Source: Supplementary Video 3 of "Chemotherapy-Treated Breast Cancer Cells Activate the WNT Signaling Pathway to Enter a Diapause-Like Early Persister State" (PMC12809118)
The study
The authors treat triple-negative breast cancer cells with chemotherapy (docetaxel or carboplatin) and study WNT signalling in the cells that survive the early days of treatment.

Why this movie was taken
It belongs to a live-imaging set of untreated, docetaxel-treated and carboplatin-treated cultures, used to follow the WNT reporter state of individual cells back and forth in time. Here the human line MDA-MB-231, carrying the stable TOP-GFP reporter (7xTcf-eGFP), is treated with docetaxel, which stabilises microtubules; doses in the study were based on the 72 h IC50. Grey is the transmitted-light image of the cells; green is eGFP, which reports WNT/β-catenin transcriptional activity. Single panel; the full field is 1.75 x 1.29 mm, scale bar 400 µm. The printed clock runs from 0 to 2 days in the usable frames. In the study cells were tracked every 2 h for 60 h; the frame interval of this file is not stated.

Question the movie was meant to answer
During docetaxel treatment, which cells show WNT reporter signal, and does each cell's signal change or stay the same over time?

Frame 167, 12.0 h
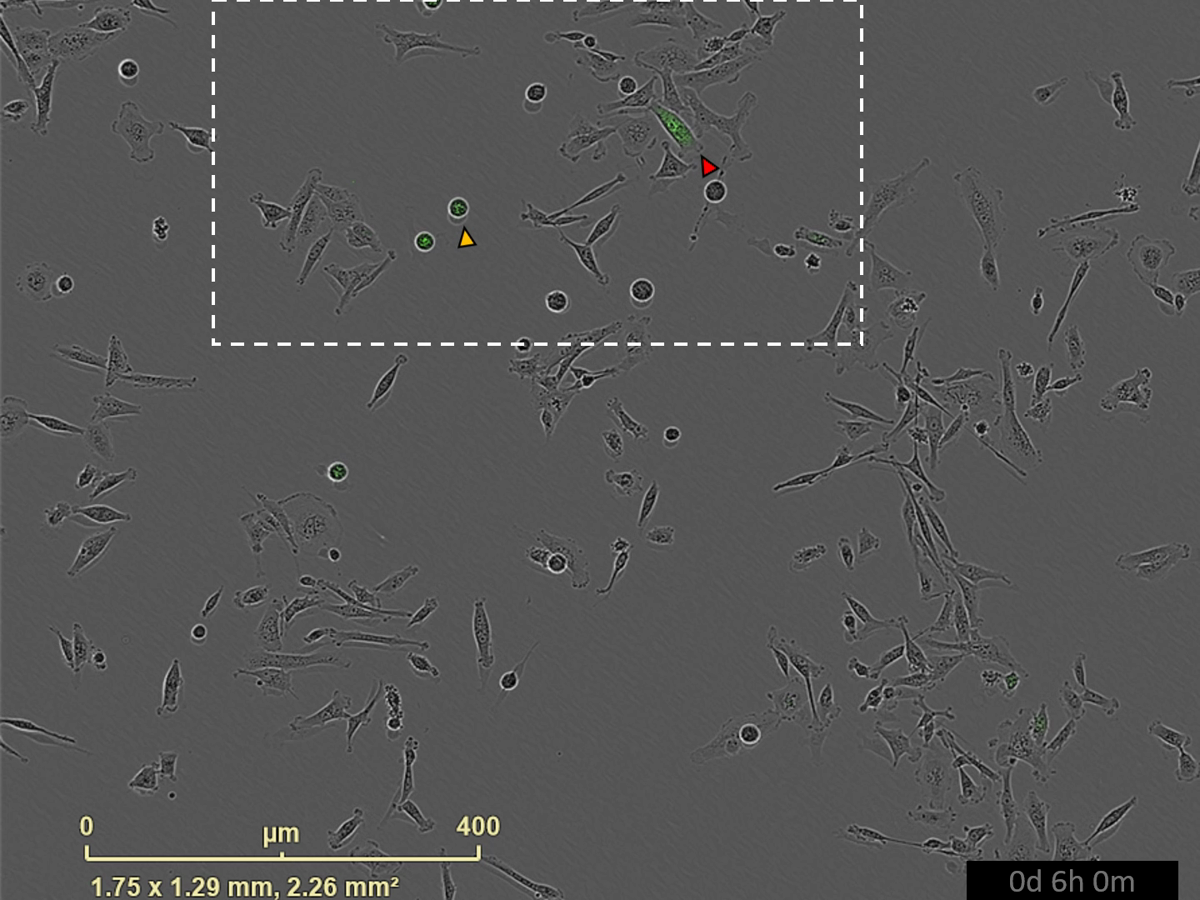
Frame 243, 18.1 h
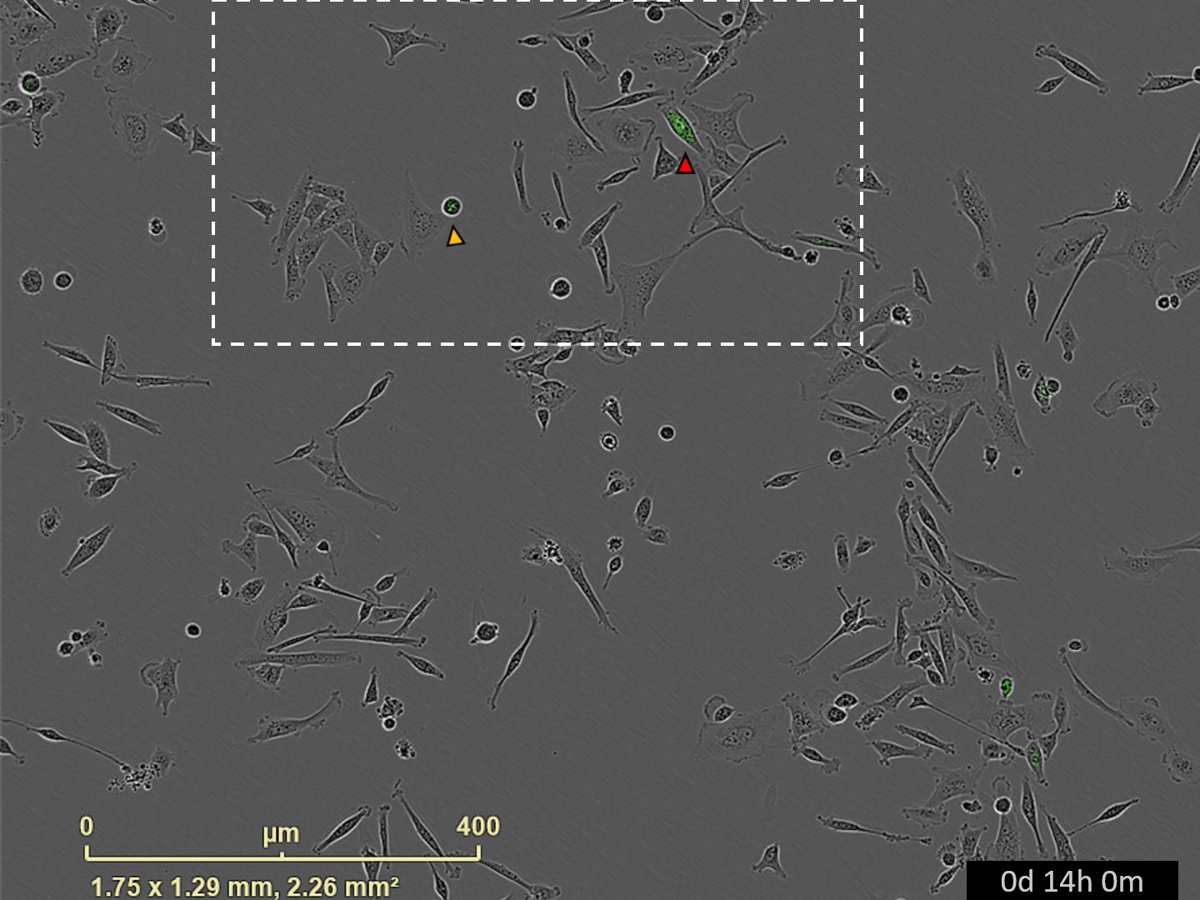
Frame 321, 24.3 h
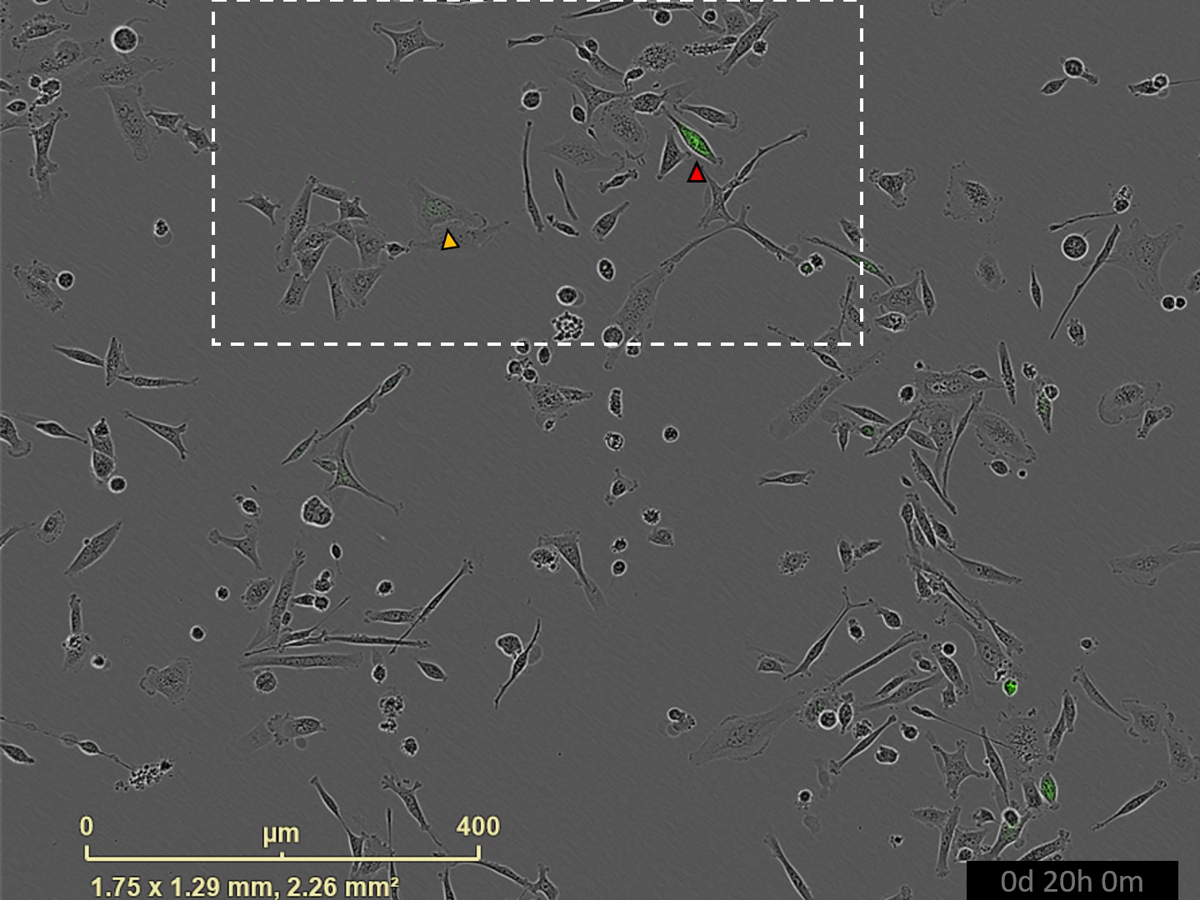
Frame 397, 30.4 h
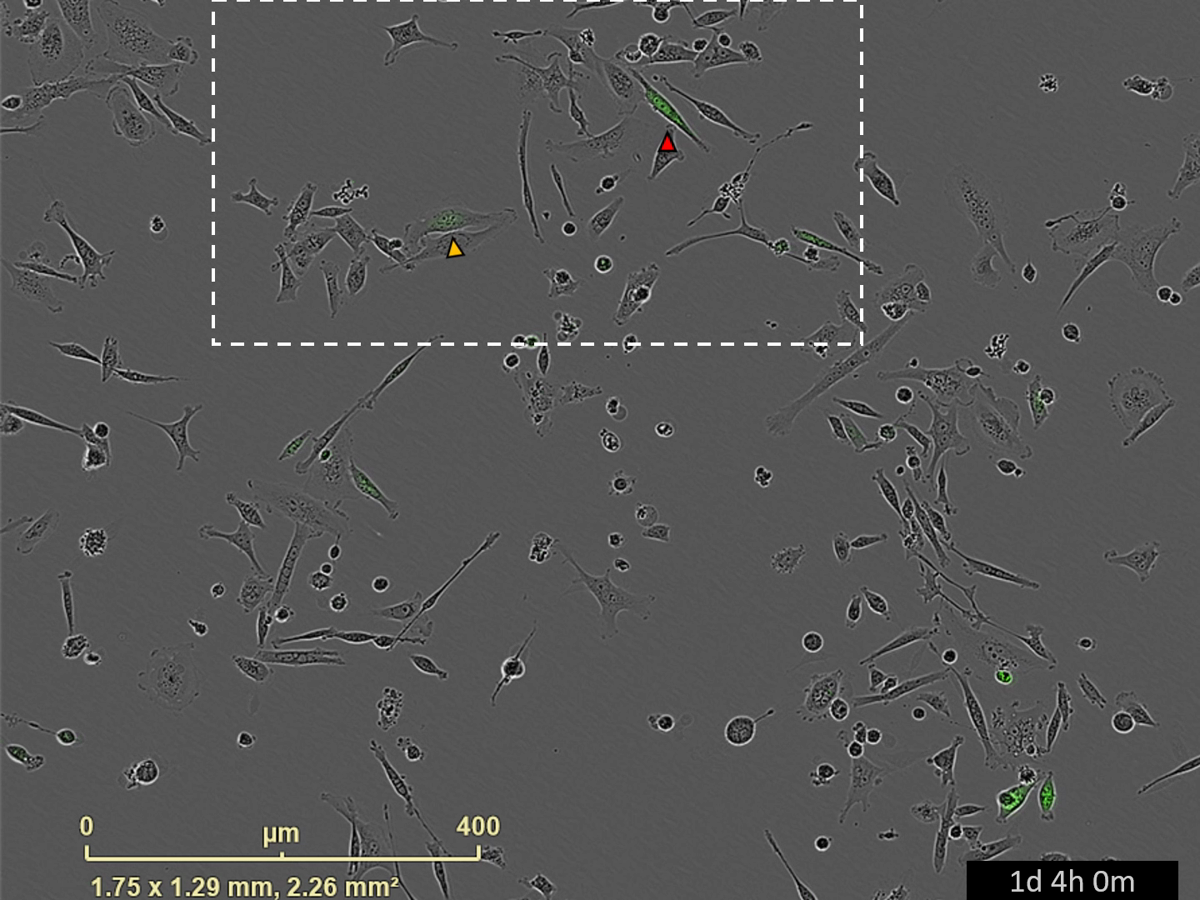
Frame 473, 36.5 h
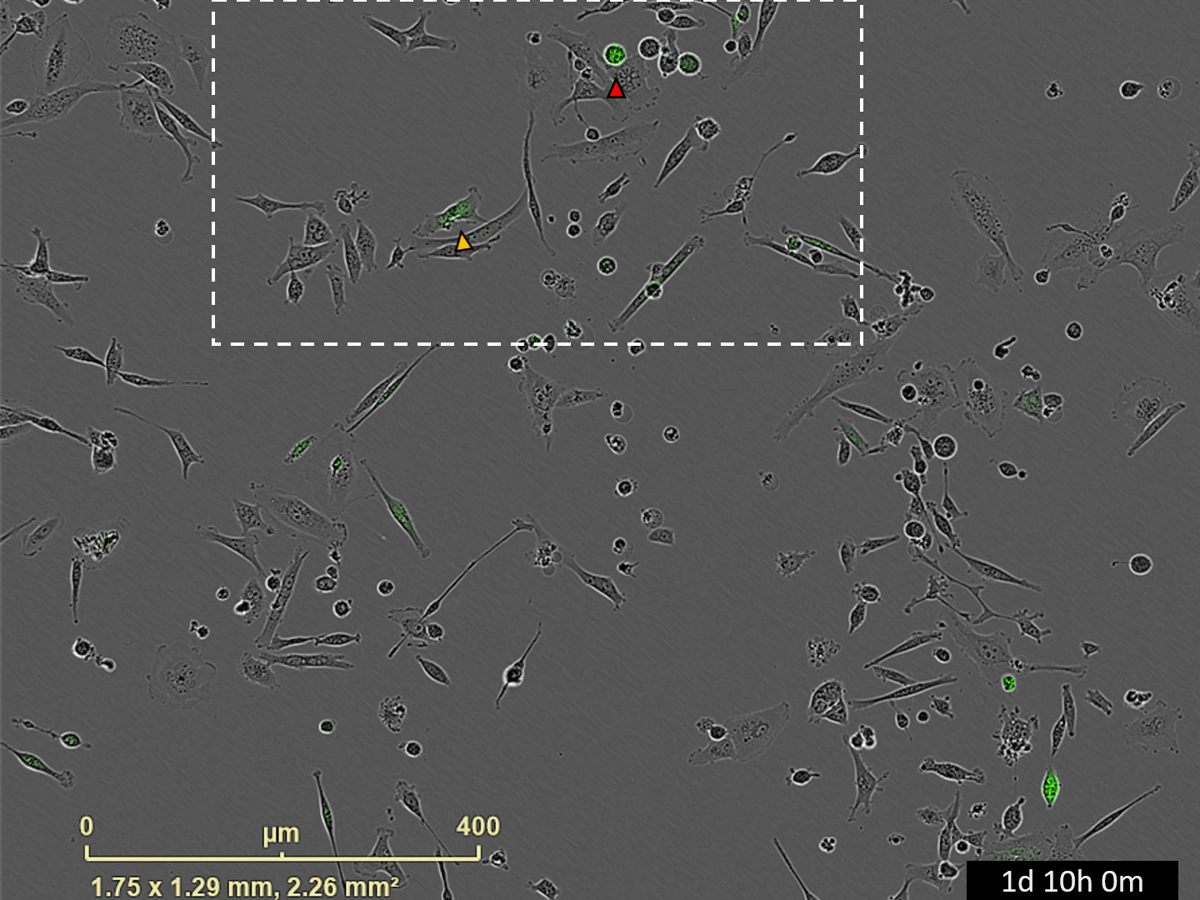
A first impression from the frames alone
One cell's eGFP collapses within 2 h as its touching neighbour's rises. The notes record that the marked round cell kept almost constant total eGFP to 14 h. Its signal fell to about a quarter by 16 h and below detection by 18 h, just as it flattened against a formerly positive neighbour. The neighbour's signal more than doubled from 16 to 20 h while it stayed flat. Established knowledge: ordinary eGFP usually has a half-life of many hours, so a fourfold loss in 2 h is too fast for transcriptional shutdown plus normal turnover. Inference: the likeliest cause is thinning below the display threshold. Other causes are swapped identities when the cells overlapped, partial fusion or cytoplasmic transfer, or sudden leakage or proteolysis. The opposite changes at the moment of contact make transfer or misassignment worth excluding, because this pair is the main evidence for a falling and recovering WNT state.

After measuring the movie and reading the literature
Spreading cells lose visible WNT glow
A glowing round cell goes dark on screen within four hours as it flattens beside a neighbour, but two other cells in the same movie also dimmed as they flattened without a flat partner, so thinning of the cell is the likelier cause than loss or transfer of the glow.

Raw fluorescence is not available, so the decisive test, whether the cell's total eGFP was conserved, cannot be run. What follows is about displayed signal in one pair of cells.

The observation holds. On still 2-h frames the arrowed round cell keeps about 5000 units for 14 h, then falls to 1284 and to 0 by 18 h, while its neighbour doubles from 16 to 20 h. Video 4 is the same field with the arrow elsewhere and agrees, but it is a re-read and not a repeat.

A flat partner is not needed. The neighbour was itself a bright round cell; when it flattened earlier, before reaching the marked cell, it fell from 7400 to 3440 in 2 h, and the marked cell did not gain. A third, isolated cell rose 2.35-fold on rounding, then divided, spread and fell from 4196 to 0 in 6 h. So 3 of 3 eye-checked cells in this movie dimmed on flattening. One dividing cell in the carboplatin movie looks alike.

The favoured reading is optical: the overlay has a hard floor, the footprint grows about five- to sevenfold, and dilute eGFP drops out of sight. The step from spreading to loss of display is inferred. Several measurements go against a simple rule. Rounding raised the total in only 1 of 3 measured, eye-checked cells: the neighbour went from 13844 to 12524 when it rounded at 32 h, and a bright untreated cell went from 14632 to 8048. Unchecked automatic links in the carboplatin movie are mixed. The marked cell also stays dark for 12 h, so some real decline may add. I put thinning at about 70%.

Transfer is unlikely but not excluded. The pair's displayed sum falls 61%, the neighbour keeps rising after the marked cell is dark, and an earlier contact at 10-12 h brought no loss. A small body left behind holds 2.5% of the 14-h signal.

The identity worry is partly right, for the label. On 9 of 9 plateaus to 16 h the arrow tip sits below the marked cell; at 18 h it sits below the neighbour, on the dark cell's body. This is one event, and distance alone does not decide it. If right, the arrow does not follow continuous signal in one cell, although the neighbour was green at start and end.

In the passages read, the paper gives high-low-high cells as a minority class (8% in docetaxel) and describes no shape correction (Fig. S5). Whether any of its scored cells were misjudged is untested. Raw integrated eGFP with a constitutive second colour would settle the matter.

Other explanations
Real fall in eGFP, from lower synthesis plus turnover (about 15% as main cause; likely as an addition). For: slow fading of N from 8 to 14 h, M dark for 12 h, noise in shape control. Against: the third cell rises 2.35-fold in 2 h on rounding, and a fourfold fall in 2 h is fast for ordinary eGFP (established knowledge).

Rapid proteolysis or leakage (about 5%). A small blebbing body stays at the round cell's old place at 16 h, with 132 units, 2.5% of the 14-h signal. M lives on.

Transfer or partial fusion (about 5%). For: the cells touch, changes are opposite, and N's protrusion already reaches M at 10-12 h. Against: during that earlier contact M does not fall (4688, 5484, 4931, 5180); the displayed sum falls 61% from 14 to 18 h; N keeps rising for 10 h after M is dark; outlines stay separate. Since a floor breaks conservation, this is not excluded.

Swap of the real cells (about 3%). Against: continuous outlines from 14 to 22 h, but in two copies of one recording with 2-h gaps.

Focus or bleaching (about 2%). Against: the bright red-marked cell stays bright over the same hours.

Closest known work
Nearest: PMC12809118 (source; opened by passages) reports changing WNT states in these cells, using display-positive cells, with no shape control found. Left as new: only a caution on one pair and a probable arrow move.
PMC2826402 (opened by passages): the 7xTcf-eGFP vectors; its 7TGC form carries constitutive mCherry, which could serve as a shape reference (my inference); no spreading artefact in the passages read.
PMC10112890 (opened by passages): contact-dependent transfer of Cas9 from HEK293T into MDA-MB-231 through open-ended tubes; makes transfer conceivable, but different donor and assay.
PMC3006339 (abstract only): says transcription is silenced in mitotic arrest, relevant if these round cells are arrested, which I did not test.
Searches 30, 31, 33, 36 gave no paper naming this artefact for TOP-GFP. That rounded cells look brighter in widefield images is established knowledge, not found in print here.

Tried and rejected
Frames inside crossfades: rejected, since two time points blend. Video 4 as a replicate: rejected, same field. Automated links in Video 5: of three round-to-flat, 0.21 was confirmed by eye as a dividing cell, 0.09 is a false call (cell still round, moved), 1.3 was unchecked and goes against my reading; three flat-to-round links (0.95, 1.24, 0.81), unchecked, show no consistent rise. The 6.85-fold flat-to-round link in Video 4 was unchecked and is not used. Video 1 gave no clean round-to-flat or flat-to-round link. The first long linking run printed nothing and was rewritten. Pair-sum conservation as a strict test: rejected, because the floor breaks it. M's identity after 30 h is less certain, since another dark cell joins, so its 32-34 h values (771, 1240) and 36 h (265) are not relied on.

